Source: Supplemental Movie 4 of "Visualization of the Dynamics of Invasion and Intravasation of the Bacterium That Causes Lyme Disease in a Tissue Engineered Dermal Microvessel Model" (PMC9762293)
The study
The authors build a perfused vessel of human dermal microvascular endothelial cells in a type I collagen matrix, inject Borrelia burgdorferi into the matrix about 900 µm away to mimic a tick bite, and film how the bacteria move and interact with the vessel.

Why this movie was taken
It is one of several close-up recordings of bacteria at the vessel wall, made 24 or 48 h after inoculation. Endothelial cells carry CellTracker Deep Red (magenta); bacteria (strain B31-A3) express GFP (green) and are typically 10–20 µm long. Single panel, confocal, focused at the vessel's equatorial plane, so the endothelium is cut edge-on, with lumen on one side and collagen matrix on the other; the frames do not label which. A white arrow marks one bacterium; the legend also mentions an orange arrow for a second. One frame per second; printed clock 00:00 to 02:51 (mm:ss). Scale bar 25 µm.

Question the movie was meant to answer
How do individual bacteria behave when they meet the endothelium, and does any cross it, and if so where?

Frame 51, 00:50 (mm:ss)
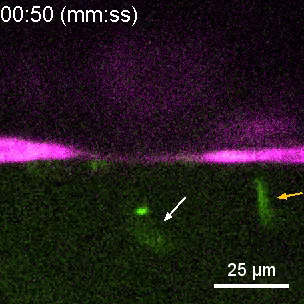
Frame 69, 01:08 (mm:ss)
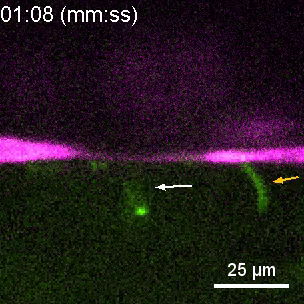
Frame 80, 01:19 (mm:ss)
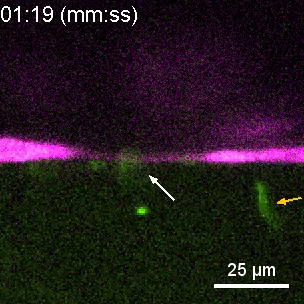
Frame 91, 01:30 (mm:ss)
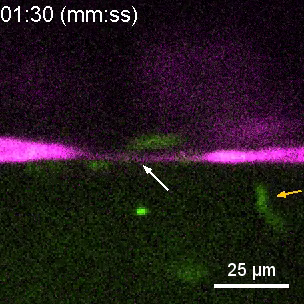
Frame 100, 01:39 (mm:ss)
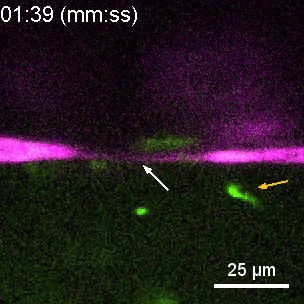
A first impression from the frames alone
One wall site is reused for at least five passages in both directions without a visible lasting gap. Seen: the white-arrowed bacterium straddles or passes the layer repeatedly from 01:09 to 01:22 at nearly the same spot, and returns to it at about 01:29. The CellTracker layer looks continuous afterwards. Inference: a pre-existing or newly made opening stays easy to reopen for about 20 s. It is probably a junction, but could be a thin transcellular channel. Reversible crossing also means that a bacterium seen in the lumen is not yet committed to entering flow.

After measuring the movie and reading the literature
Lyme bacterium threads repeatedly through one vessel-wall spot
In one film, a single Lyme bacterium slid back and forth across the wall of a lab-grown blood vessel at nearly one spot for about 20 seconds, twice slipping largely back to the tissue side after its body had appeared inside, but whether it used one gap or left and re-entered cannot be told.

What cannot be decided comes first. There is no depth stack, junction marker or leak tracer, so route, single channel and tethering are untested, and the main claim rests on one bacterium.

In that bacterium the event is plain. From 01:09 it pushes part of its body through the thin endothelial stretch, withdraws, pushes through again, withdraws again, and at 01:14 appears wholly luminal (97% of signal). It then returns three times: at 01:15 (46% on the matrix side, 24% in the wall), at 01:18-01:21 (23-75% matrix), and shallowly at 01:28-01:29. None of these is a full return. It then rests above the wall until 02:44. All nine straddling frames cross within 2.9 µm, in the dimmest magenta stretch, well above control noise and without drift. Afterwards magenta at the site is unchanged (-0.09, SE 0.64), which rules out a lasting slit of about 0.5 µm but only marginally one of 0.2 µm; a small fall 2-3 µm to the left goes against perfect continuity. A gap during passage is untestable because green bleeds into red.

So the observation holds, and the inference only partly. 'Five passages through an opening that stays easy to reopen' assumes that the bacterium leaves and re-enters. Its tip stays at or near the site at both extremes, and one unfinished crossing with reversing motility explains the same frames. Against this, wall signal falls to background in several frames, so full exit remains possible, and 4-7 µm of blur prevents a decision.

Replication is weak. Of three assessable other movies, none shows return to the matrix after a luminal frame. S6 shows a luminal body drawn back into the wall (54% wall, 2% matrix) and out again; S5 shows only probing before passage; S3 passes once. S6 also begins with a blurred body above the wall, which warns that position above the wall is not by itself proof of lumen.

The paper describes motion before transmigration and tethering after it, and Figure 3c skips these returns. Reciprocal movement during crossing, at up to 10.4 µm/s and ascribed to partial adhesion, was published in 2008 for exit from mouse vessels; steps here are 8-13 µm/s. What remains is a single, inward-direction case of a known behaviour, with the modest hint that a luminal-looking bacterium is not yet committed.

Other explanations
1) Full exit and re-entry through a gap that stays passable (first reader): about 20%. For: background wall signal at f71, f73, f75, f78 and f85. Against: tips stay close by; a thin blurred tip would fall below the limit. 
2) Projection: crossing out of plane, or 'above the wall' not meaning lumen: about 15%. For: 4-7 µm blur; in S6 f5-9 a blurred body lies 63-96% above the wall before the motion that the paper calls pre-transmigration, so position above the wall alone is not proof of lumen. Against: at the equator a 75 µm radius wall shifts only about 0.7 µm inward at 10 µm depth (inference), and this body lies about 5 µm above the wall centre and stays there from f91 to f165. 
3) Several bacteria alternating: very unlikely; one connected body per frame of about 20 µm when in plane. 
4) Transcellular channel: not excluded by the pixels; no junction marker. This is a route question that cuts across 1 and the best explanation.

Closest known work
Nearest opened paper: PMC2408724 (Moriarty 2008; passages and a long section read). Same: B. burgdorferi translating reciprocally while crossing endothelium, mostly at junctions, at up to 624 µm/min = 10.4 µm/s, one cell travelling 610 µm for 19.7 µm net, attributed to partial adhesion. Differs: extravasation in mice. What is left as new: one example in the intravasation direction, timed at 1 s, in which the body appears wholly luminal and then returns partly to the matrix at the same site. PMC9762293 (source, opened): search before crossing, tether after it. PMC12546650 (opened by keyword): fixed-tissue EM of lymphatic intravasation, both routes. PMC12061299 (opened by keyword): extravasation in engineered vessels; no such reversal in the passages returned. PMC4686178 (keyword query gave no match). PMC11792520 (abstract only): transcellular entry. PMC8437435, PMC9827561 (abstracts only): leukocyte hotspots.

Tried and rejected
Correction to my first draft: I had read S5 f1 as a long luminal tip and S6 f34 as a return to the matrix side. Measurement says otherwise: S5 luminal share is 0.15 at f1 and at most 0.07 in f2-21, rising to 0.27-0.62 at f22-24; S6 f34 matrix share is 0.02. The yellow haze in S5 is present in all frames. Also rejected: drift; noise; lasting slit of about 0.5 µm at the site. Failed or not used: static-dot centroid (wrong window); green totals with unmasked arrows only qualitatively; single-frame S6 wall peaks in quiet frames. Positive control for segmentation: S3 passage found at f24-25 (luminal share 0.13, 0.43).

